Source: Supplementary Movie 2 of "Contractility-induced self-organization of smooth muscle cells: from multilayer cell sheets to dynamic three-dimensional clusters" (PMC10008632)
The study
The authors grow bovine aortic smooth muscle cells (passages 3-10) on flat surfaces, film how the organisation of the cell layer changes over hours to days, and combine the films with physical modelling. They vary seeding density (40,000, 80,000 or 160,000 cells/cm²) and test the role of contractility.

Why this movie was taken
It is part of the basic description of how the cell layer behaves, with no drug treatment mentioned for it. Single panel, transmitted-light (phase contrast) time-lapse with a 10X objective; there is no fluorescent marker, so grey levels show only optical contrast. The surface (tissue culture plastic or fibronectin-coated glass) and seeding density are not stated for this movie. The printed clock runs from 00:00 to 43:00 h over 130 frames, which works out to about 20 min per frame; time zero is the start of the clip, and its delay after seeding is not given. Scale bar 100 µm.

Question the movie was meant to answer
Does the arrangement of the cell layer change over time, and if so where, how and how fast?

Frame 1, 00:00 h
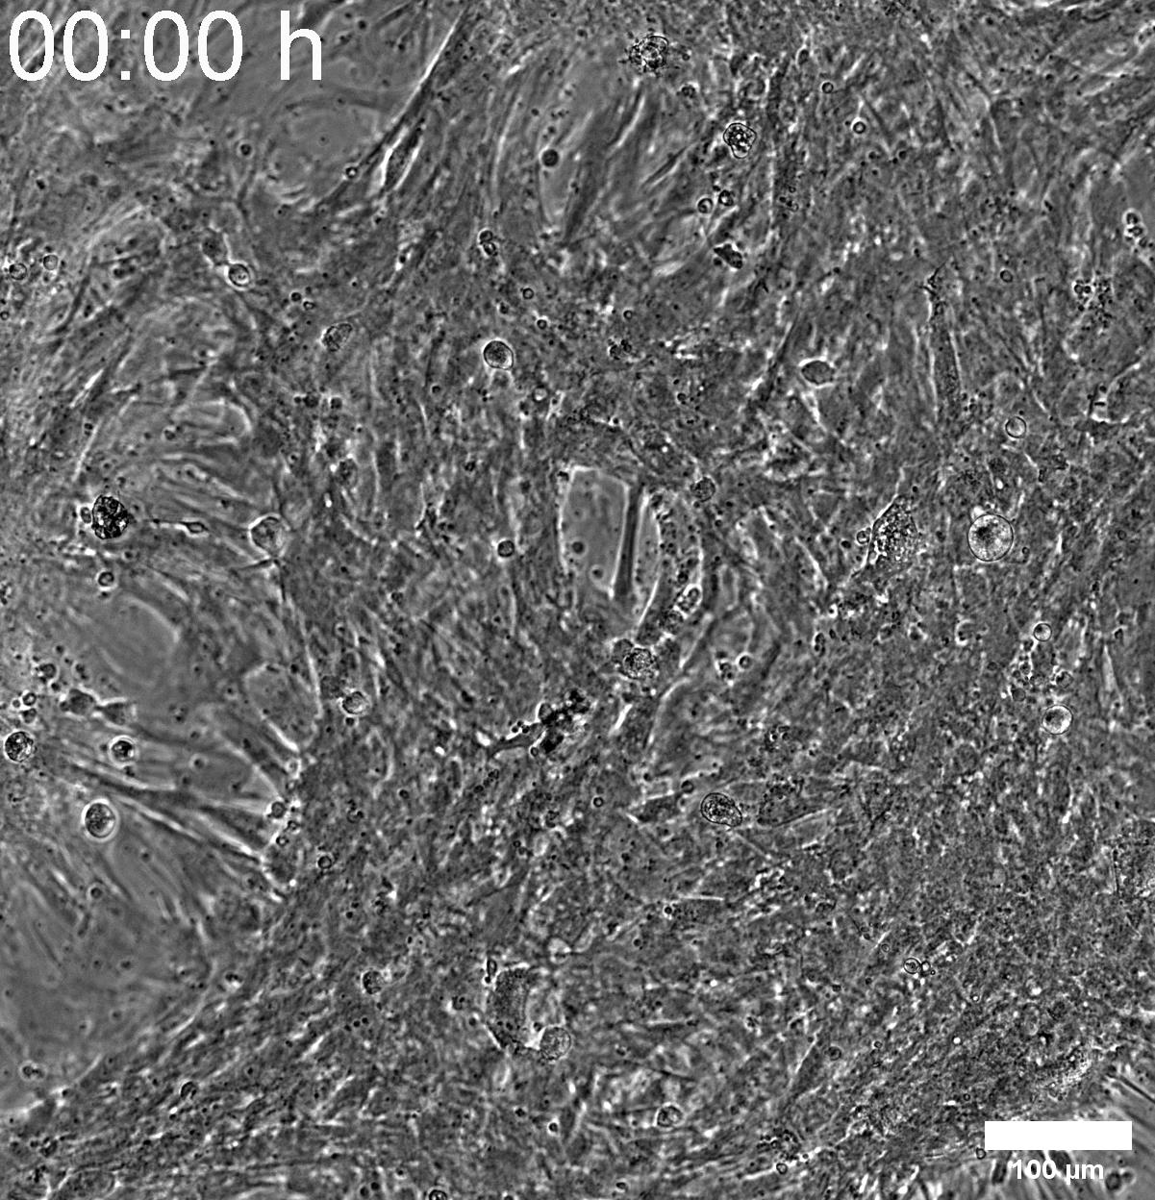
The sheet is made of bovine aortic smooth muscle cells: spindle-shaped, contractile cells that pull on the surface through actomyosin stress fibres anchored at focal adhesions, and on each other through cell-cell junctions and the matrix they secrete. In other work, a flat layer of such cells persists while adhesion to the surface holds against this pull; if tension wins, the layer can tear, retract and thicken, whereas migration and division tend to close gaps. The movie asks which way this balance goes, where, and how fast.

At the start of the clip the cells already form a nearly continuous but uneven layer. Most of the field is crowded, with cell borders hard to separate, probably because cells overlap or lie in more than one layer. Smooth, apparently cell-free areas interrupt it along one side, at the upper edge and near the centre. Around the large side gap, cells stretch out in taut, fan-like arrays, and one thin strand spans the small central hole between straight edges, which suggests the cells there are under tension. Rounded cells on top may be dividing, dying or poorly attached. A single frame cannot tell whether these gaps are opening or have yet to be filled.

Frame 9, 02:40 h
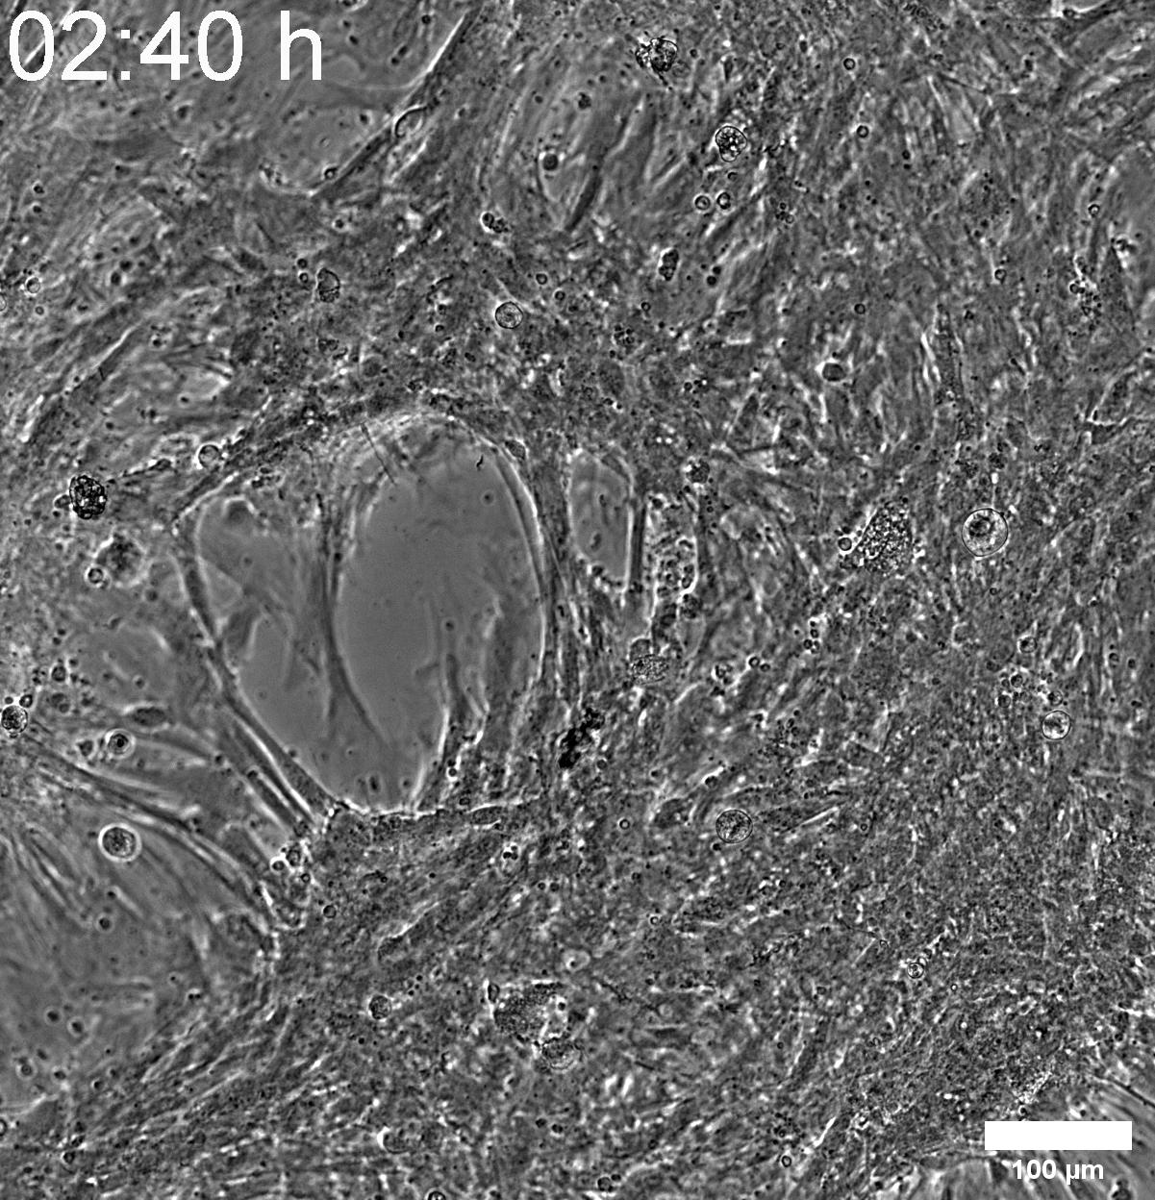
The sheet has torn open in what was crowded tissue between the side gap and the small central hole. Cells there thin into stretched fibres by about 01:00-01:20, and a hole roughly 120 µm across is open by 01:40. It reaches about 240 µm by 02:20, then grows only slightly by 02:40. Each edge retreats at nearly 90 µm/h during the fast phase, quicker than smooth muscle cells usually crawl, so elastic recoil of a contractile layer that has lost its local anchorage is likelier than migration. What failed first, focal adhesions, cell junctions or matrix, is not visible.

Cells bridging the hole are drawn into strands; one long strand is lost by 02:40, while another persists and thin spread cells remain on the floor. Retracting tissue gathers into a smooth, curved rim of aligned cells, probably carrying the released load. The neighbouring small hole narrows as this tissue shifts toward it, whereas the distant sheet changes little, so the failure is local.

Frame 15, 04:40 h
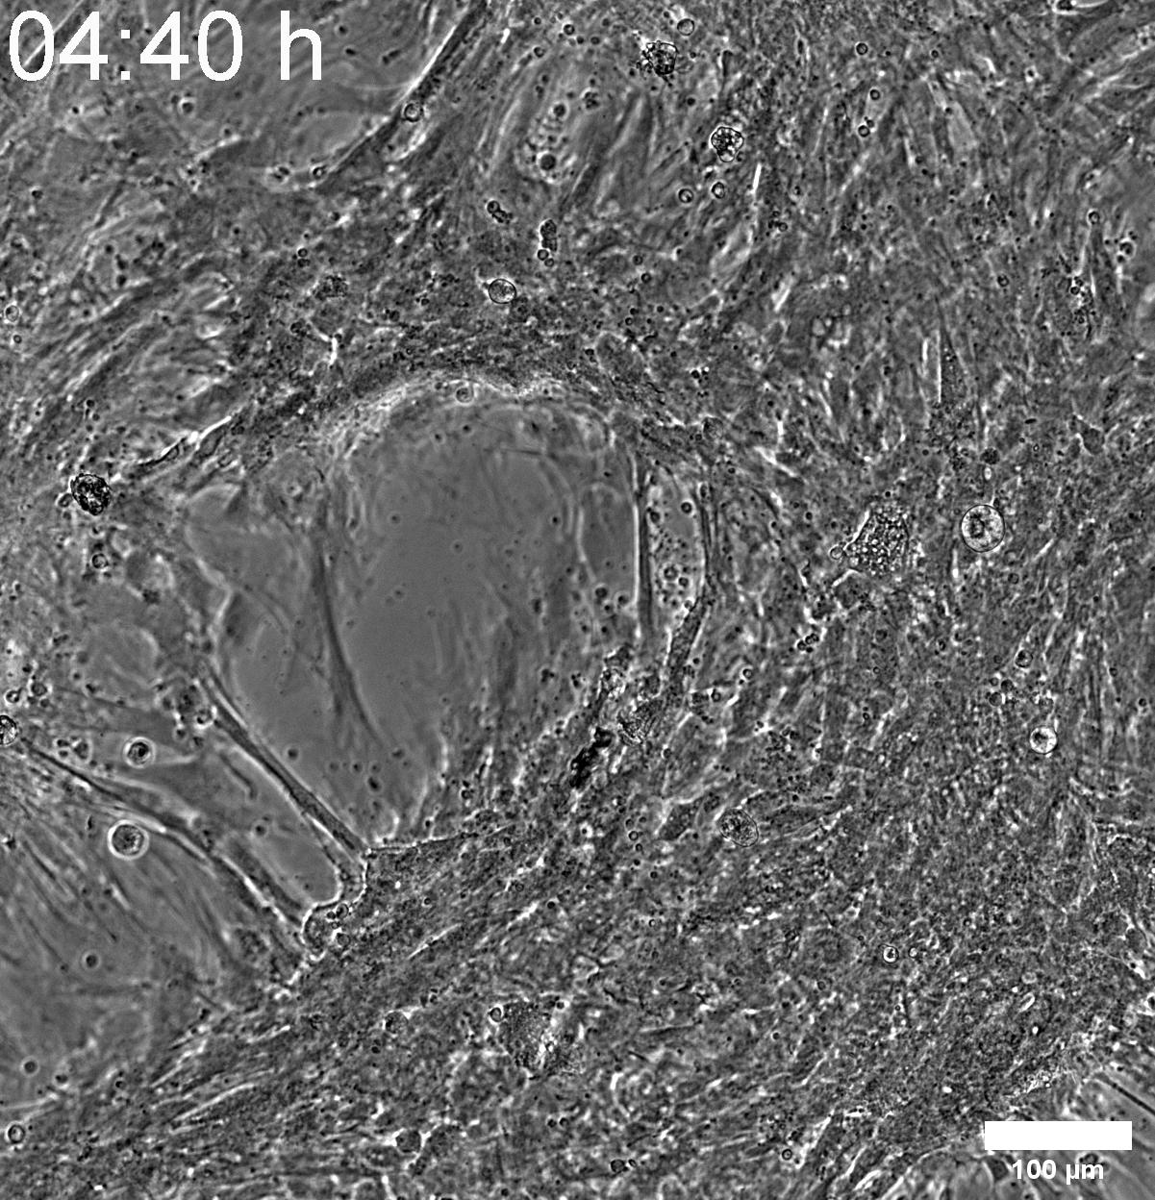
The tear is now spreading by losing the tissue bridges beside it. Cells separating the main hole from the small central one are drawn from a band into a taut cord by about 03:00. The cord holds until 04:20 and is gone by 04:40, joining the two holes into an opening roughly 280 µm wide. As fewer cells span the gap, each probably carries more tension until an anchorage or junction fails; the 20-min sampling does not show which.

The same sequence is starting on both sides: beyond the lost bridge, two more strands now flank a clearing slit, and the band facing the side gap has narrowed to cords with a smooth, concave edge between them. Elsewhere the rim retreats slowly, about 10-20 µm/h.

Thin cells on the floor stay put as the tissue leaves, so the retracting material is probably an upper or weakly attached layer. The strand I described as persisting barely moves and stays curved, so it is more likely one of these floor-attached cells.

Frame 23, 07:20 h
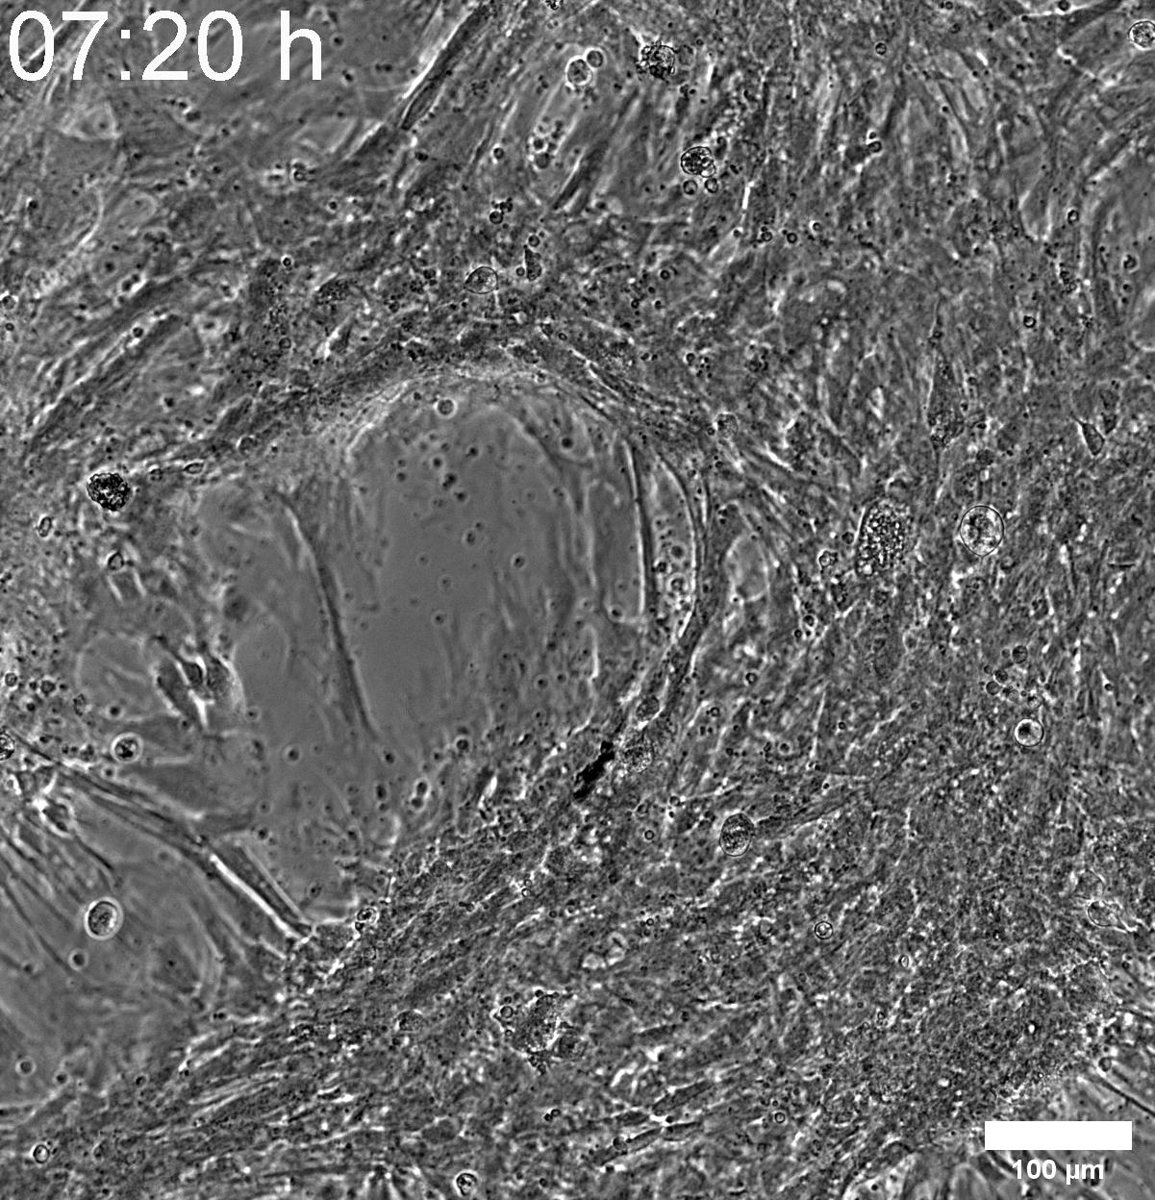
The tear extends toward the side gap by losing another bridge, while the rest of the opening nearly stops. The inner cord there, about 180 µm long, is thin but intact at 06:20 and gone by 06:40. Its pointed anchor in the sheet is blunted, and a rounded body now sits at the other end, flattening into a compact cell by 07:00. This fits a loaded cord releasing near the sheet and recoiling within one 20-min interval. The next cord outward now looks straighter and brighter, so it has probably taken over load.

Elsewhere tension and adhesion seem close to balance. The far rim retreats only about 2-5 µm/h, and the strands flanking the slit hold without it widening, which weakens my expectation that this side would soon fail too. The outer strand has joined the rim as a smooth arc of aligned cells, probably spreading tension around the hole. Behind this arc, however, a clearing about 30 by 50 µm opens between 07:00 and 07:20, so the tissue there is beginning to part. The floor-attached cell stays in place, and no cells are visibly closing the main hole.

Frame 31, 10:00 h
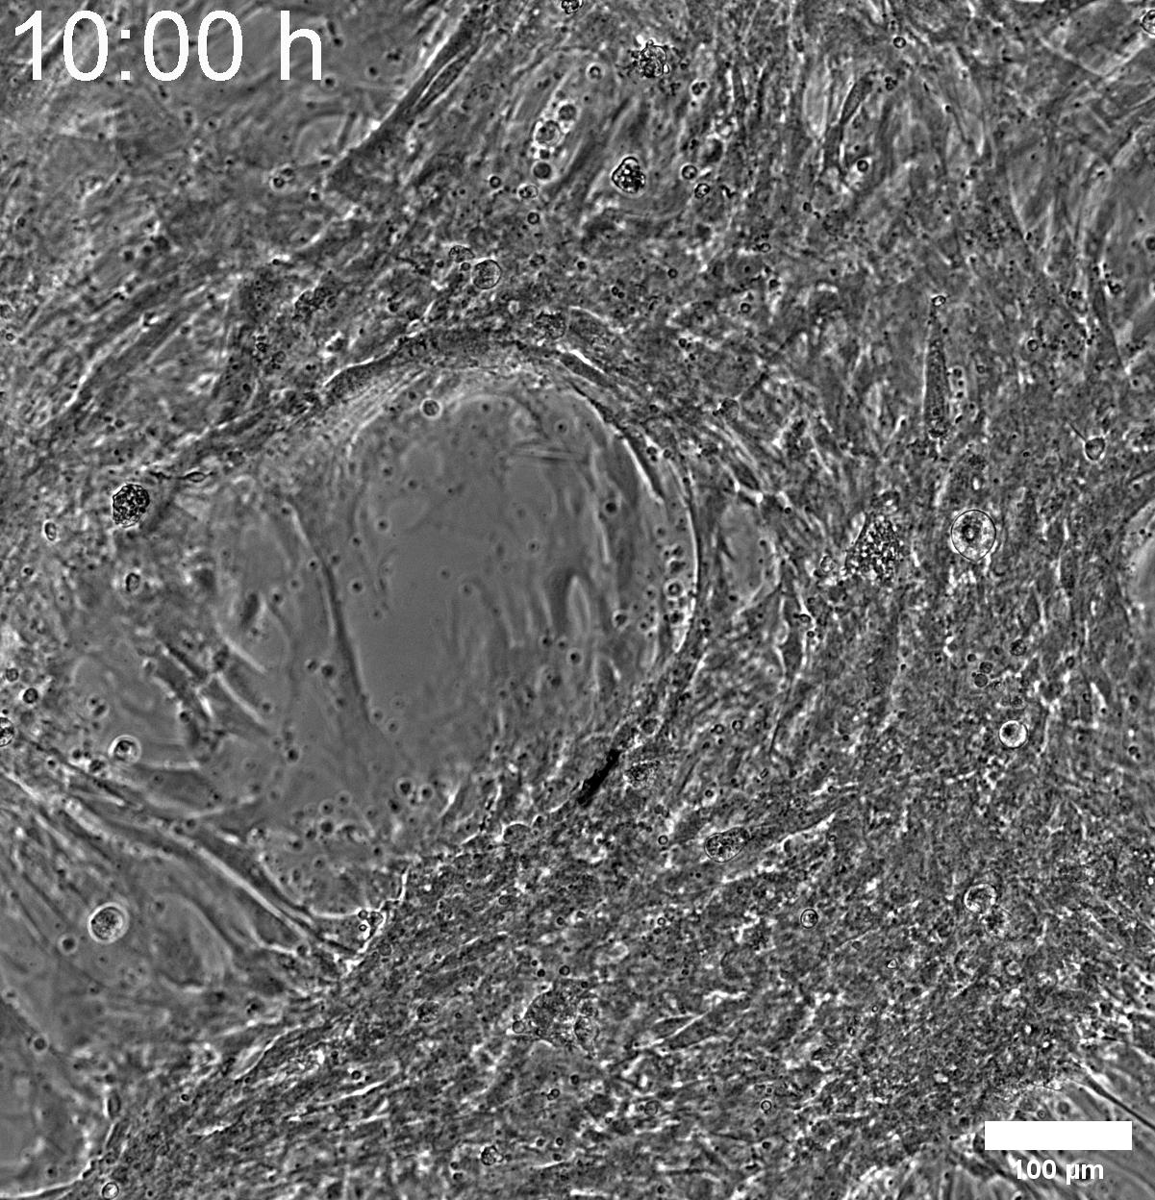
The contractile sheet now loses the strand it had kept beside the slit. The inner strand thins until 08:20 and is gone by 08:40, leaving a short tapered remnant on the upper rim, as expected if a loaded strand recoiled. My last note was therefore premature in doubting that this side would fail: it failed late. The slit joins the main opening. The outer arc of aligned cells barely moves, but the clearing behind it grows to about 40 by 65 µm by 09:00 and then stalls, so the arc is holding while it is being cut off from the sheet as a new bridge.

Retraction also appears in a second place, at almost the same time. At the lower end of the side gap, aligned tissue withdraws by roughly 60 µm, most of it between 08:00 and 08:40. A rounded body on this tissue is carried along at up to about 50 µm/h and then slows to about 10-15 µm/h, as a releasing elastic layer would. The exposed area keeps a smooth concave edge. The cord toward the side gap dims and bends without visibly breaking, perhaps losing tension as its anchorage shifts.

At the opposite margin, cells thin out and a smooth patch appears, possibly another failure beginning. Cells on the floor stay spread but do not close the main hole.

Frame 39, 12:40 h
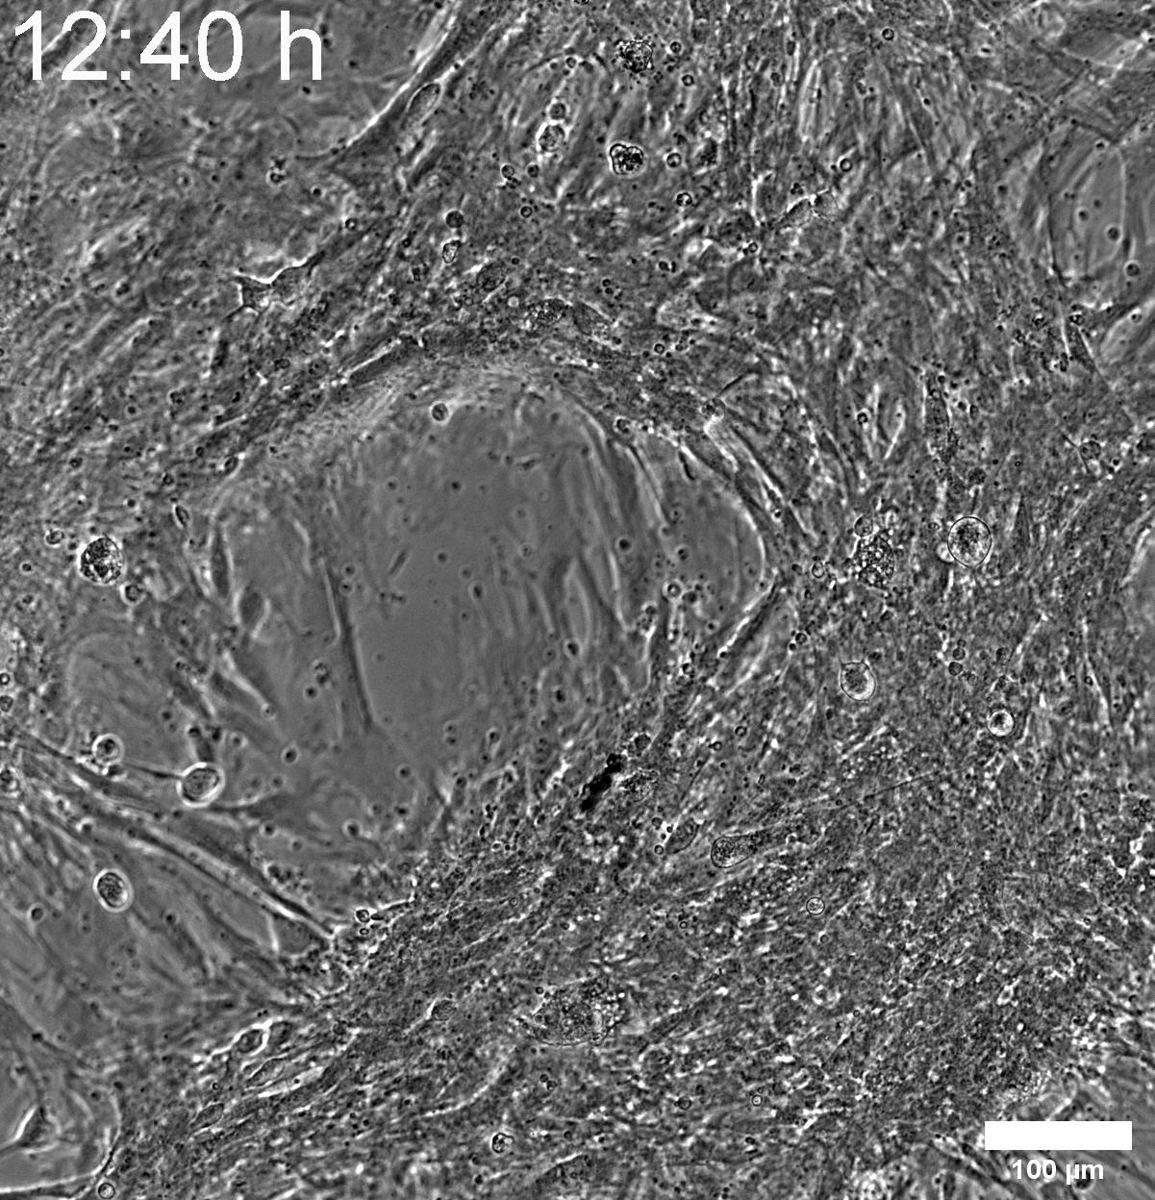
The contractile sheet loses the arc of aligned cells that had bounded the hole, completing the separation that began behind it. The clearing there lengthens again, to about 45 by 80 µm by 11:00. By 11:20-11:40 the arc is reduced to thin, nearly straight cords, and these are gone by 12:20. The hole edge thus moves outward by about 50 µm, to a new smooth, concave margin of aligned cells. Tearing therefore seems to advance by opening a gap behind the rim, isolating it as a bridge and then losing it, probably as the remaining cells become overloaded. Here the bridge lasted about five hours after the gap opened. Thin cells on the floor remain.

At the opposite margin, the suspected second failure is now a clearing patch crossed by curved strands, whereas the lower side-gap edge has stalled and its cord still holds.

In the crowded sheet between the two openings, one cell rounds up, becomes a pair by 11:40 and re-spreads by 12:20. This is most likely a division, so the tissue still proliferates while tearing.

